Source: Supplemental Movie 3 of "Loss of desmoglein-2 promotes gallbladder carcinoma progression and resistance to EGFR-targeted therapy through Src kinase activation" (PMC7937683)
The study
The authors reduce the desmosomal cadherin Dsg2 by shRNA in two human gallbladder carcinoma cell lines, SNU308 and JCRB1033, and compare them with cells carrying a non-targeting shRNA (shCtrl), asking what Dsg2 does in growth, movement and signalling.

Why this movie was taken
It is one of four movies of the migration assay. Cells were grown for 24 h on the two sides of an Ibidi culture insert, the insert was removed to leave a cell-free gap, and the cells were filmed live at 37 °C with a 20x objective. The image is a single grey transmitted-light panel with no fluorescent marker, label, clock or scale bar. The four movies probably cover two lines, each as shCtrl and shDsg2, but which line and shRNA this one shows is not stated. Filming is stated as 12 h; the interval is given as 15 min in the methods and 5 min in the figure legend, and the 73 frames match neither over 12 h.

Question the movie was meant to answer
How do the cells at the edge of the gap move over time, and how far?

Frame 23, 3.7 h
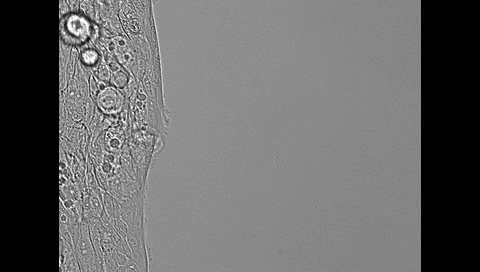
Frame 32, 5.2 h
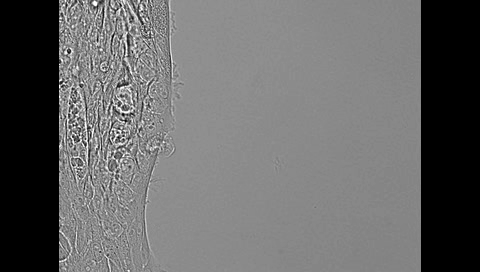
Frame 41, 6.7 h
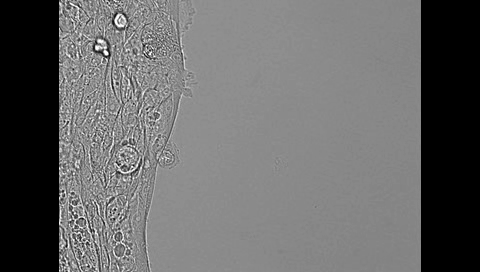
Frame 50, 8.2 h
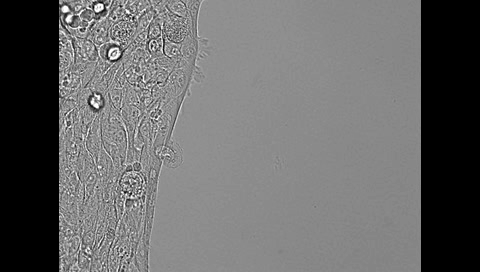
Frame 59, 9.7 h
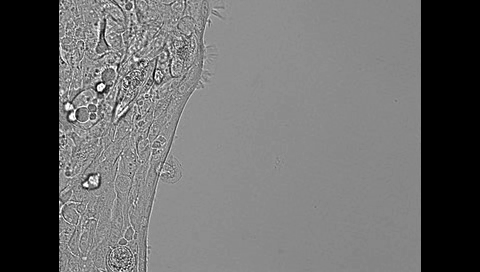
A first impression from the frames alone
Granular material crosses the margin and becomes a compact body with a persistent ruffled skirt. Seen: blebby material inside the border forms a smooth rim, granules fill it by about 5.0-5.2 h, and from about 5.3-6.0 h it passes outside the border line and condenses to a round, later crescent-shaped body surrounded by a thin skirt that lasts to the end. Inference: it could be a small cell extruded sideways into free space, a motile cell fragment, or a remnant held on the edge. A dying remnant would not be expected to keep a spread skirt for about six hours, so a living extrudate deserves testing.

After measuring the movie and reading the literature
A small body slips out past the border
At one place in a film of gallbladder cancer cells closing a gap, a thin lip appears beyond the sheet's edge, a small granular body follows it out and rounds up, and it then stays at the edge for six hours with a thin skirt while cells inside the sheet move past it.

When a carcinoma sheet spreads into a gap, its margin should advance as a row of joined cells. At one point of this margin something else happens. What cannot be known comes first: with no label and no depth, it is untested whether the object is a whole cell, whether it lives, and whether it lies above or below its neighbours.

What is seen is one event. Blebby, granular material rides just behind the border for about three hours. A thin clear lip appears beyond the border at frames 21-22, granules fill it by 31-34, and by 36-37 a compact round body sits outside. It remains to the end, six hours later, with a thin skirt. The observation is confirmed, with the lip slightly earlier than stated.

The skirt is a real structure. It carries several times the contrast of the gap for 7-10 px beyond the body, while one inert sphere at Movie 4's margin fades within 1-3 px; it does not follow focus.

The body is not simply part of the flowing sheet. From frame 37 to 73 it moves 21 px down while cells 14-22 px inside the border move about 96 px. About frames 46-61 the border line looks unbroken across it. But it is partly carried along (r = 0.51), and the border cell's own membrane was not tracked, so a thin link is not excluded.

The best reading is a small separate cell that left lamella first by overlapping its neighbours, then rounded up and stalled. Life, crawling and anchorage are inferred. Several results speak against a vigorous living escapee: it was blebby beforehand, it does not migrate, and change inside it declines. A dying cell held by its footprint remains a serious rival, and a fragment is possible.

The lip-then-body order recurs in Movie 4, the only other movie with a continuous border: lip at frames 50-54, disc by 55-56, then spreading, condensation and a dark granular end. The long-lived skirt does not recur. Movies 1 and 2 cannot test it. By eye against Fig. 2D, this movie is SNU308 shCtrl and Movie 4 is SNU308 shDsg2, so nothing supports a Dsg2 effect.

The paper reports only distance moved. Overlap and detachment of transformed cells at wounds (PMC2779654) and live extrusion are known. What is left is this order of events at a free border, seen in full once: a modest new case. Nuclear, membrane and death labels would settle it.

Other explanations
1. Dying cell or remnant with its footprint left stuck to the substrate (about 25%). For: blebby start, rounding, no net migration, declining internal change, Movie 4 counterpart deteriorates. Against: lip advances before the body, and the skirt reaches slightly further after 6 h. A persistent skirt alone does not prove life.
2. Fragment without a nucleus (about 8%). For: no nucleus visible. Against: cell-like size on an estimated scale, granular content. Not excluded.
3. Protrusion of a border cell (about 6%). For: partial co-movement (r = 0.51). Against: border line looks unbroken across it; inner cells move past it. A thin hidden link is not excluded, since the border cell itself was not tracked.
4. Halo, focus change or drift (about 1%). Against: Movie 4 round-body control, no link to focus, relative motion.
Squeezing-out by neighbours is a variant of the main reading; no ring or constriction is seen, but the force is untested.

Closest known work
Nearest opened: PMC2779654 (passages read): transformed epithelial cells in a narrow wound overlap lamellae without contact paralysis, and their contacts break. Same: overlap and detachment at a wound. Differs: colliding cells, not a body passing out through a continuous border.
PMC7349681 (passages read): review of apical and basal extrusion, dying or live. Same: a cell leaves an epithelium. Differs: no exit across a free border; it warns that form alone cannot separate mechanisms.
PMC11378474 (passages read): theory of live extrusion in crowded migrating layers. Same: live exit. Differs: extruded cells lose adhesions; here a skirt remains.
Abstracts only: PMC7810754, PMC6224566, PMC5624876, PMC3928442; none describes this order.
Left as new: only the order lip, granular body, docking with a 6 h skirt at a free border, seen in full once.

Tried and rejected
Two border segmentations failed because they included the black side bars; redone with image columns 59-420. The bump is unreliable before about frame 35 (filopodia, a passing particle), so entry timing rests on the images. Body tracking jumps several px at frames 31-35, so only motion after frame 37 is used. Frame differences as proof of a living skirt: set aside, partly jitter. A link to Dsg2 loss: no support, one event in each SNU308 movie and identity by eye. Movie 4's bright round body at the margin is not a repeat: no lip, no skirt. A blebbing cell at Movie 4's edge, frames 9-13, was not counted; it may be a division or a death. Not run: tracking of the border cell's own membrane, and an intensity profile of the border line across the body.

